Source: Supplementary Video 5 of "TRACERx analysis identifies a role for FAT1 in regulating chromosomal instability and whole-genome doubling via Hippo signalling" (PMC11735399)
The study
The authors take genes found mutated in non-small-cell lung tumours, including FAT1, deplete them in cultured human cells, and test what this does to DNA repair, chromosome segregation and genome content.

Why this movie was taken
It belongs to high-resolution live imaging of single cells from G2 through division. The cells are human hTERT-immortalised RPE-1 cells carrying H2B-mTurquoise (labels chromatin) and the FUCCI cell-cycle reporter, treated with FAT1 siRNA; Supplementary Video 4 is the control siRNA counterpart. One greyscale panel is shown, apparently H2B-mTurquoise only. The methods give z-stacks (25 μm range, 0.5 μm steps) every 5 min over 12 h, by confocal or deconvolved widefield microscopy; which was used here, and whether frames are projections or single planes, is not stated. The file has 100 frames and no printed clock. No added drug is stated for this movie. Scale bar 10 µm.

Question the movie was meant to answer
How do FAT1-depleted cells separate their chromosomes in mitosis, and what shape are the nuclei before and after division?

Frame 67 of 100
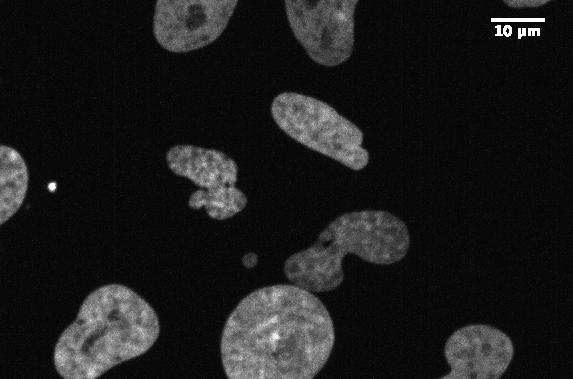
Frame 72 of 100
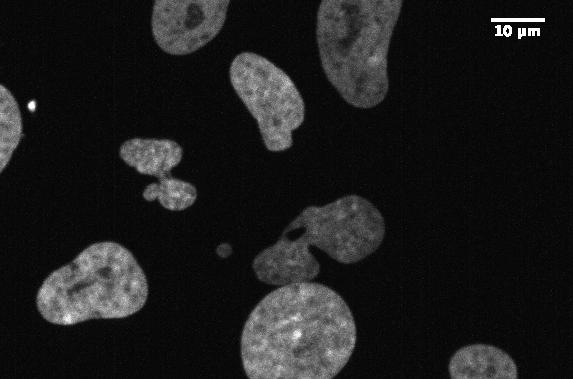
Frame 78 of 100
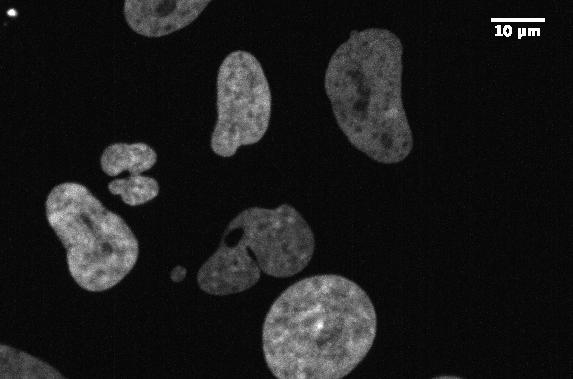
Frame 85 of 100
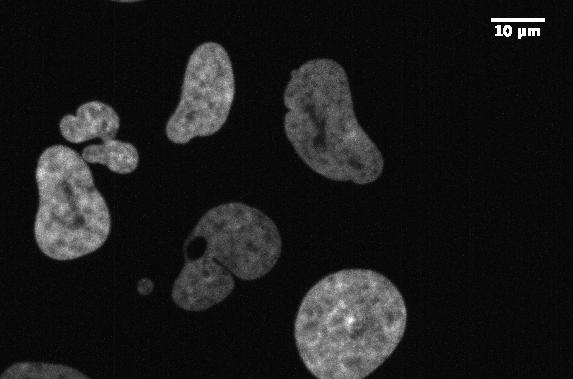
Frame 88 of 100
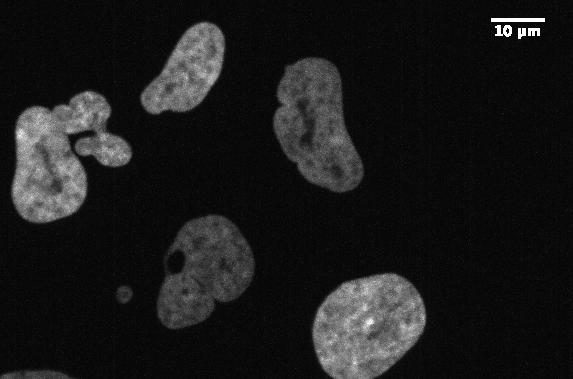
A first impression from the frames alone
A daughter nucleus forms a chromatin-free hole after exit, widens it, then holds it open for hours behind a thin rim. Seen: pinholes appear about an hour after anaphase. They become one opening as dark as the area outside the nucleus, which widens until about frame 86 and then stays stable with an unbroken thin chromatin rim. Nucleoli in the same nucleus are greyer. Known: ring-shaped nuclei have been linked to missegregation. Inference: the hole opened late, during nuclear expansion, rather than being left directly by the anaphase chromosome ring. A small cytoplasmic or microtubule-filled passage may have been sealed in and then stretched to a mechanical limit.

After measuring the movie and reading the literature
A lasting hole in one daughter nucleus
In one filmed division of a FAT1-depleted human cell, one of the two daughter nuclei developed a DNA-free gap about an hour after the chromosomes parted, which widened over about 90 minutes and stayed open behind a faint strip of chromatin; similar "doughnut" nuclei are already known.

In one of the two daughters of the single FAT1-depleted division filmed at this resolution, a hole appears and lasts. The control movie offers two daughters and neither has one. That is too few to say anything about FAT1.

Three tests the explanation needs could not be run: the original z-stack, markers for envelope, tubulin, Golgi or centrosome, and counts over many divisions. One test that could be run went partly against it: at the site traced backwards, no dark pixel is present before frame 63.

What is seen: chromatids part between frames 53 and 54 with bridges between them. A pinhole appears 45-50 minutes later, at 5 minutes per frame, and reaches background by about frame 68. It widens from 1.7 um2 at frame 68 to 11.9 um2 at frame 86, then stays near 10-11 um2. The rim is faint: closed in every frame from 77 only when the threshold is lowered as needed, and not at one fixed threshold in some late frames. Nuclear area changes by less than 10% while the hole nearly doubles, so whole-nucleus growth alone does not explain the widening.

Depth is inferred. Brightness of overlapping nuclei disfavours a summed image and favours a maximum projection, in which a black hole would mean no detectable chromatin at any depth; but small-patch samples were brighter in the overlap, so this is not proved.

How it formed is also inferred. At frames 57-61 this daughter is a row of fingers facing its sister, and the hole traces back to the base of one finger beside a notch that fills by frame 62-63. Closure of that notch is my preferred reading, about 55%; later opening at the thin waist remains a serious rival, because a hidden tilted tunnel must be assumed to explain the missing early seed. What widens the hole, and any mechanical limit, are untested.

The source paper's figure for this experiment counts deformed daughters and shows a bilobed nucleus, with no hole visible. I found no mention of holes in the passages read; I did not open every figure. The nearest paper opened reports doughnut nuclei in the same cell line after TPX2 excess, formed round microtubule asters in telophase, with hole size reduced by Brefeldin A. Toroidal nuclei are also a proposed instability marker. What is left as new is one timed, off-centre example on the midzone flank.

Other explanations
1. Gap opened later in an already closed nucleus, at the thin waist (the first reader's "late" timing): about 27%. For: no dark pixel before f63. Against: finger and notch at the same site earlier; a narrow tilted tunnel could be hidden.
2. Chromosome ring around a persistent polar aster, as in TPX2 doughnuts: about 8%. For: same cell line and final shape. Against: eccentric, midzone flank, no ring visible in this daughter at f56-60.
3. Full-height inclusion (vacuole, droplet, nucleolus) or a deep pit within a sealed nucleus: about 8%. For: smooth round outline; depth not directly measured. Against: as dark as the medium while nucleoli are grey.
4. Display, focus or single-plane artefact: about 2%. Against: present in every frame from f65, moves and turns with the nucleus.
FAT1 dependence is a separate question and cannot be judged: 1 of 2 daughters against 0 of 2.

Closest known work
NEAREST, opened by keyword: PMC7072206, excess TPX2 in hTERT RPE-1. Same: cell line, origin at mitotic exit, time-lapse, doughnut nuclei persisting in interphase; lamin B1 lines the hole, microtubules pass through, centrosomes often inside, Brefeldin A makes holes fewer and smaller. Differs: TPX2 overexpression, no rise in bridges or laggards, doughnut already in telophase around astral microtubules.
PMC10822581, opened by keyword: toroidal nuclei as a chromosomal-instability biomarker with cytosolic contents in the void, detected in 80% of cell lines screened by Almacellas et al. 2021; mentions holes next to the nuclear envelope as a source of detection error. Static images, no formation history.
PMC12669695, opened: no match for doughnut or hole terms.
Almacellas 2021 was not found in searches and not read.
LEFT AS NEW: one time-resolved example with an off-centre hole on the midzone flank that becomes visible and widens after telophase, next to a bridge and a micronucleus.

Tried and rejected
Measurements against my reading: no dark pixel at the traced site before f63; small-patch overlap brighter than the rest of the bright nucleus, 153 against 120 and 140 against 127, which weakens the maximum-projection inference (the end-of-nucleus measure also includes some non-overlapped area, and that end read 145 unoverlapped at f1); rim not closed at fixed threshold in some late frames, and many weak rays.
Method failures: first tracker lost the hole when nuclei touched or the rim was faint (its areas before f74 include a touching neighbour and are not used); backward tracking failed below f77 in a check, replaced by a check. Detector also hits prometaphase gaps and spaces between touching nuclei (f87-93 near x=77; Video 4 f38-40). Sister tracking jumped to a neighbour at f71-76 (ignored) and reads the cleft between lobes at f77-78. Video 2 view saturated by my scaling.

